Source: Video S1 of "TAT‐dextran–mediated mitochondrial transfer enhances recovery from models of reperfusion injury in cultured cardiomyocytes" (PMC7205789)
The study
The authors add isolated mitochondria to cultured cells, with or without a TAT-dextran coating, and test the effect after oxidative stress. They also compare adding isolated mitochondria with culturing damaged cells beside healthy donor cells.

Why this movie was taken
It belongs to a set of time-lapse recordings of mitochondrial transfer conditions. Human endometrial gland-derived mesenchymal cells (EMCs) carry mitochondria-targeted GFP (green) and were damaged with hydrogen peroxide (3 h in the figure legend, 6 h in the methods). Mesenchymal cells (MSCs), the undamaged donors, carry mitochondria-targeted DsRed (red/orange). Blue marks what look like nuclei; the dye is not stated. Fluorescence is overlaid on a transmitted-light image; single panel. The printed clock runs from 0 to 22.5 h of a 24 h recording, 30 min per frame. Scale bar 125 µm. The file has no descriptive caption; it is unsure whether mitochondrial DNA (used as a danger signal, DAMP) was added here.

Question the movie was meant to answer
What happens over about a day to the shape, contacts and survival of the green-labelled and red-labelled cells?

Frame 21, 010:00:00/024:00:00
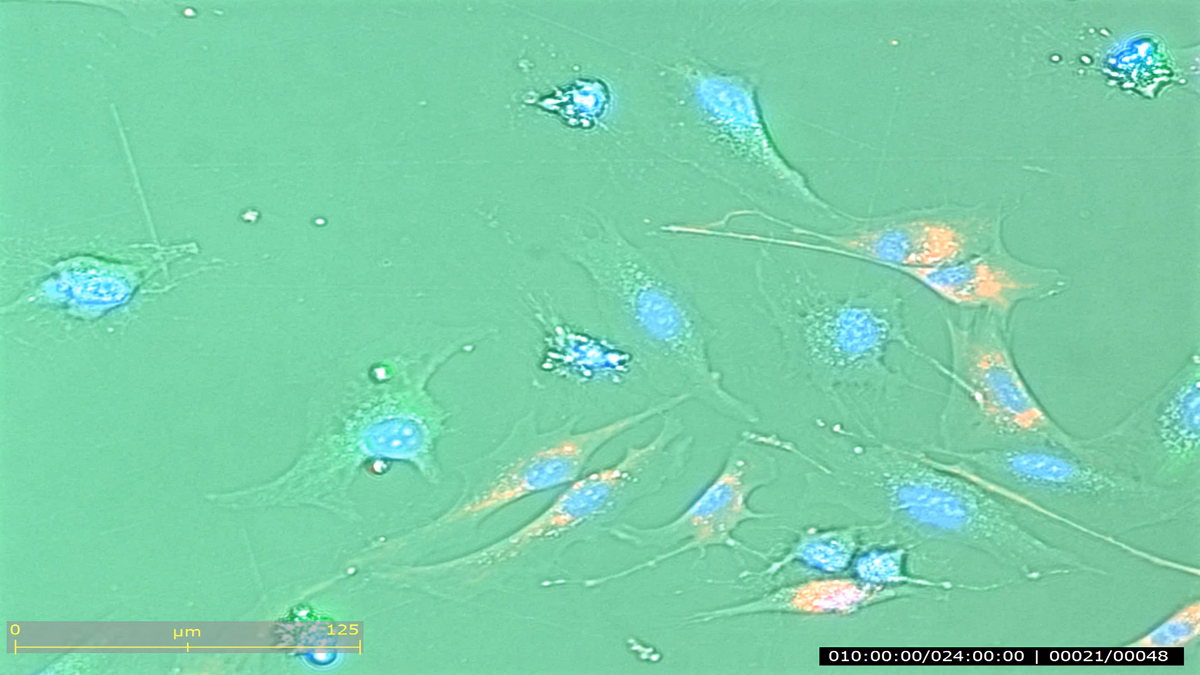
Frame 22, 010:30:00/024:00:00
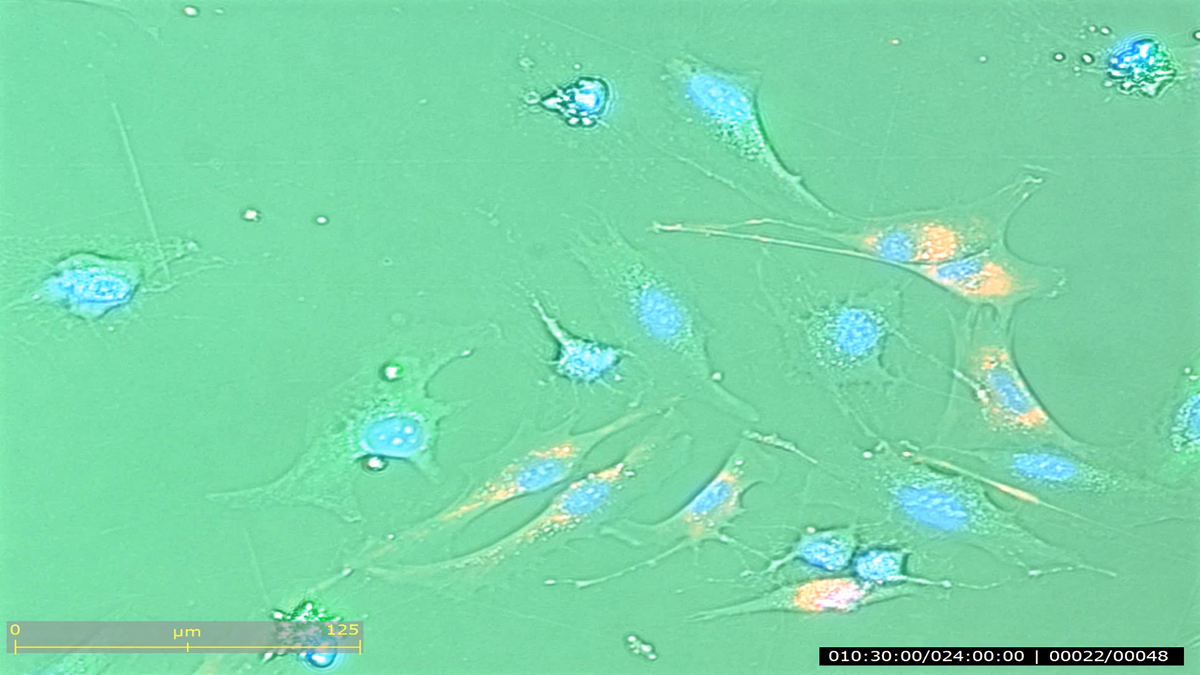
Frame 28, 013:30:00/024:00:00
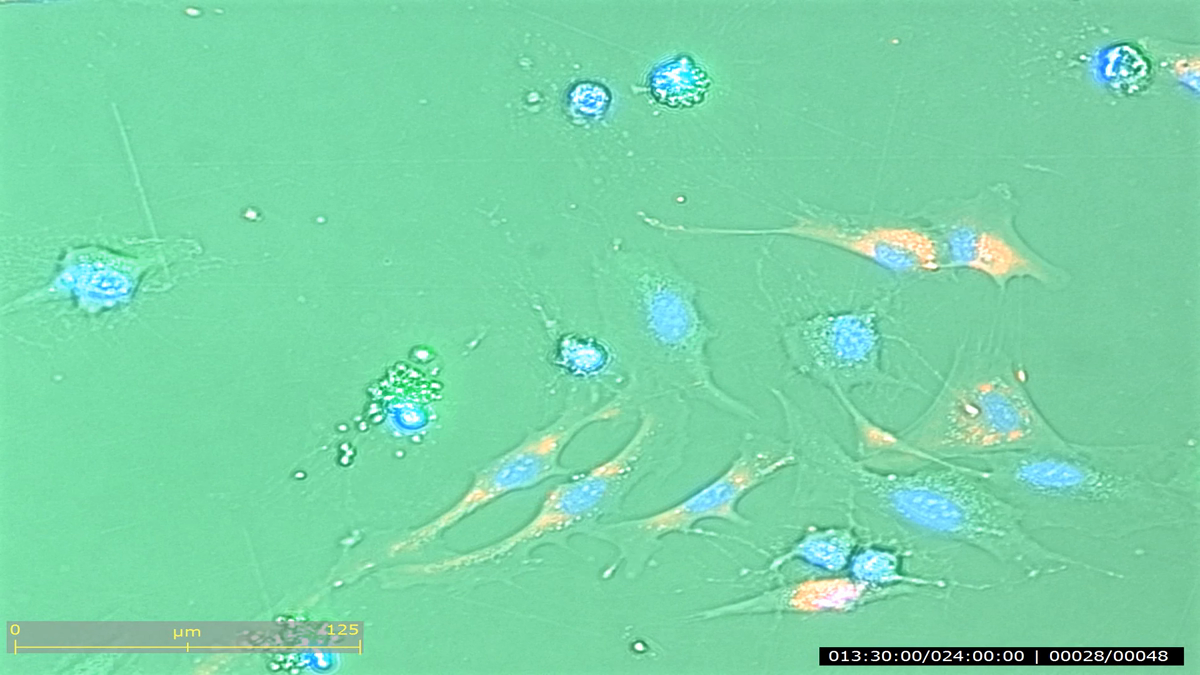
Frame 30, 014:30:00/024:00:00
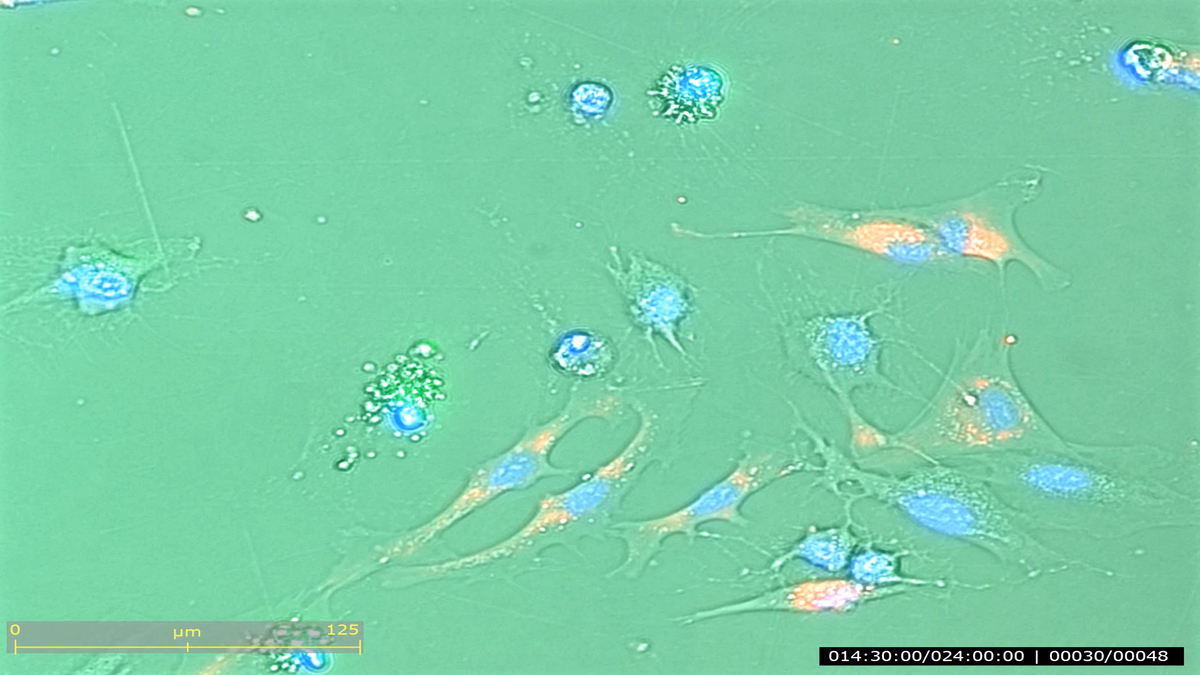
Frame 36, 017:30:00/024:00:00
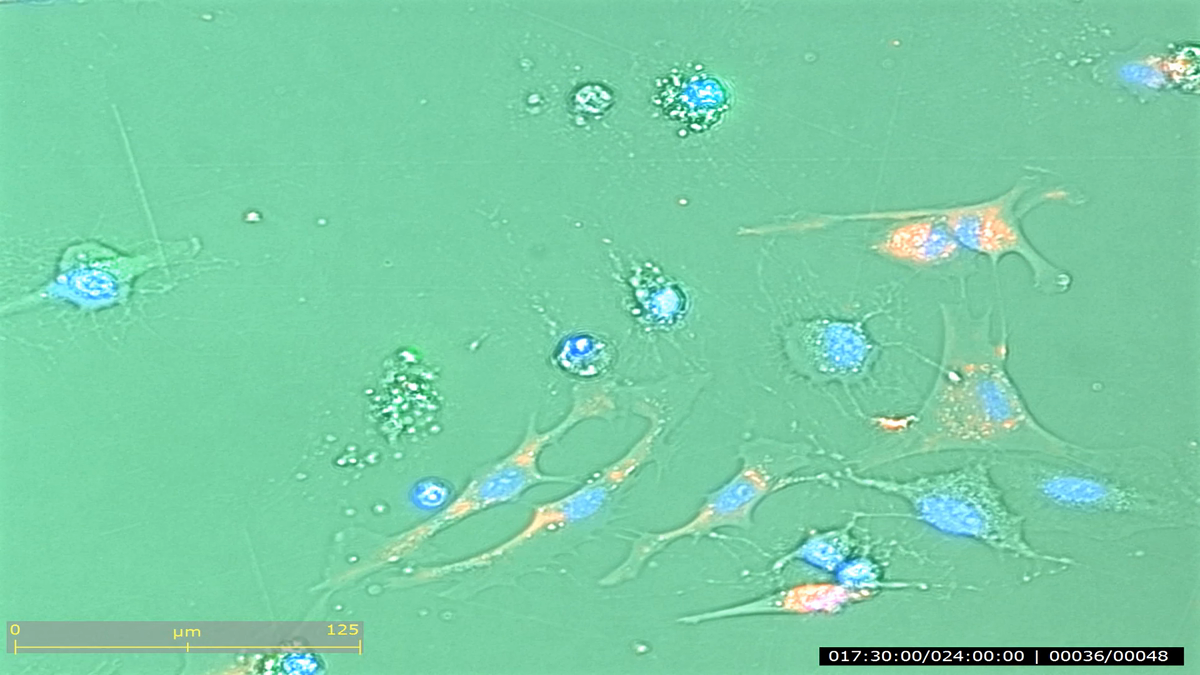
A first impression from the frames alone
A nucleus-free DsRed fragment stays contractile for hours, then balls up and ends beside another donor. Seen: the tail is severed by about 10.5 h, draws in, becomes three-armed by 13.5 h and is joined by an arm to a living EMC until 16 h. It suddenly becomes a refractile ball by 16.5 h. Unlike ordinary debris it is not washed off: its shard remains against the spindle donor's edge to 22.5 h and looks less refractile late on. Established: enucleated cytoplasts can stay motile and contractile for hours. Inference: about 6 h from severing to collapse may be an energy-limited lifetime, and the final holder may be a donor, so shed mitochondria could be recycled by donors rather than given to injured cells.

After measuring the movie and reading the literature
Torn-off cell tail reshapes, then balls up
In one donor cell, a torn-off tail with labelled mitochondria and no visible nucleus kept changing shape for about six hours, then abruptly rounded up and stayed as a separate lump at the edge of another donor cell.

The tests that would settle the first reader's inferences (ATP, membrane potential, membrane integrity, z-sections, two donor colours) do not exist in these recordings. What follows separates the seen sequence from its untested causes.

Seen, in one fragment: a donor mesenchymal cell leaving at lower right drags a DsRed-bearing tail. The tail still reaches the image edge at 10.0 h, has parted by 10.5 h, and its path is empty from 11.0 h. The remnant has no visible nucleus. Its red mass shifts about 35 um within half an hour, forms a three-armed body, and shortens from about 20 to 13 um by 16 h. One arm runs to a living EMC; the opposite arm is gone by 15 h. Between 16.0 and 16.5 h it becomes a ball of about 11x9 um and jumps about 13 um onto the edge of the spindle donor, without losing red signal. No frame shift or intensity step explains this. The observation is real.

The interpretation is partly right. Of three torn pieces followed, one here and two in S2, only this one gave about six hours between severing and collapse. One S2 tip was compact while still joined to its parent and round about an hour after its thread was breaking; another tail became a shard as its thread broke up. A fixed lifetime is unlikely. Release of the last anchor as trigger is about even odds: the S2 tip had begun shortening while tethered, and loss of one arm here did not cause rounding.

Recapture is not shown. One of three pieces rests on a donor and none of three is visibly engulfed. The shard barely moves after 18.5 h while the donor nucleus comes toward it, and it is still a separate lump at 22.5 h. Its late dimming could be slow loss of content, focus or threshold. Staying in place is not evidence of capture, because other debris stays too. S3's red rod is inert and of unseen origin.

The authors cite this movie only for bursting EMCs; the shard appears uncircled in Fig 4B. Figs S1-S3 were not opened. In print, blebbisomes are nucleus-free, mitochondria-carrying bodies of about 10 um, left in one retraction and freed when a nanotube is severed; migrasomes are smaller. Blebbing cannot be judged at 30-min sampling, so identity is inferred. What remains is a well-timed example of a known kind, with a possible caution for DsRed transfer counts that was not tested.

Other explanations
1. Fixed, energy-limited lifetime of about 6 h (first reader): For: 1 of 3 pieces gave about 6 h from severing to collapse. Against: the two S2 pieces compacted or rounded within about an hour of thread breakage. Untested, no fuel readout. About 10%; a variable fuel limit cannot be excluded.
2. Engulfment and recycling by the donor: For: the shard sits at the donor edge for 6 h, the gap shrinks and late refractility falls. Against: 0 of 3 visibly engulfed; separate outline at 22.5 h; the donor moves toward it. Cannot be settled without z-sections. About 7%; plain adhesion, about 85%.
3. Passive recoil and pulling by the EMC and donor on a mechanically inert piece: For: the jump on release, and the arm to the EMC may be the EMC's own. Against: fan formation and redistribution of red mass over hours. About 30%.
4. Lysis at 16.5 h: Against: red retained for at least 3 h. About 5%; later leakage is not excluded, given the fall after 19.5 h.
5. Still joined to its parent by an unresolved thread: Against: path empty from 11.0 h. About 5%.
6. Camera, focus or splice artefact: Against: no global shift or intensity jump at frame 34. Under 2%.
7. 'Not washed off' as evidence of capture: rejected. No wash is seen, and burst-cell debris and the isolated S2 ball also stay put.

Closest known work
PMC11906356 (blebbisomes, Nat Cell Biol 2025; passages opened): nearest. Normal and cancer cells leave behind, in one retraction event, nucleus-free bodies of 10 um average (up to 20 um) with functional mitochondria, joined by a membrane nanotube that is then severed. Same: origin, size (about 11x9 um when round), mitochondrial label, no visible nucleus, severed link. Differs: continuous blebbing is their hallmark and cannot be judged at 30 min; mitochondrial function is unknown here. Left as new: only the timed sequence in an MSC co-culture (three arms, last-arm release, ball, rest on a donor edge), in one fragment.
PMC9023195 (migrasome review; passages opened): 0.5-3 um vesicles on retraction fibres, can carry damaged mitochondria and be taken up by neighbours; much smaller.
PMC4598952 (MSC vesicles taken up by macrophages; abstract only): small vesicles, different recipient.
PMC7500557 (enucleated-cell mechanics; abstract only): nucleus may be dispensable for migration; artificial enucleation.

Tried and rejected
Fixed lifetime: 1 of 3 pieces gives about 6 h and the two S2 pieces give about an hour or less after thread breakage. Donor uptake: no merging of outlines by 22.5 h. 
Measurements against my own reading: loss of the opposite arm by 15 h did not trigger rounding; luminance SD rose before collapse; the S2 tip shortened before its thread broke; late red sum fell 40-50%, partly a threshold effect (24k at 21.0 h between values near 19k). 
Other pieces: a small red fleck by the spindle donor from 12 h stays at or near its edge to 22.5 h, origin not traced; an S2 rod-like process vanishes between 8.0 and 8.5 h, fate unknown, so not every severed or retracting process leaves a lasting body. 
The donor-nucleus track picked the neighbouring EMC nucleus at frames 24 and 28; those distances were discarded. The S3 red rod was rejected as a repeat. The first S2 script failed and was rerun.

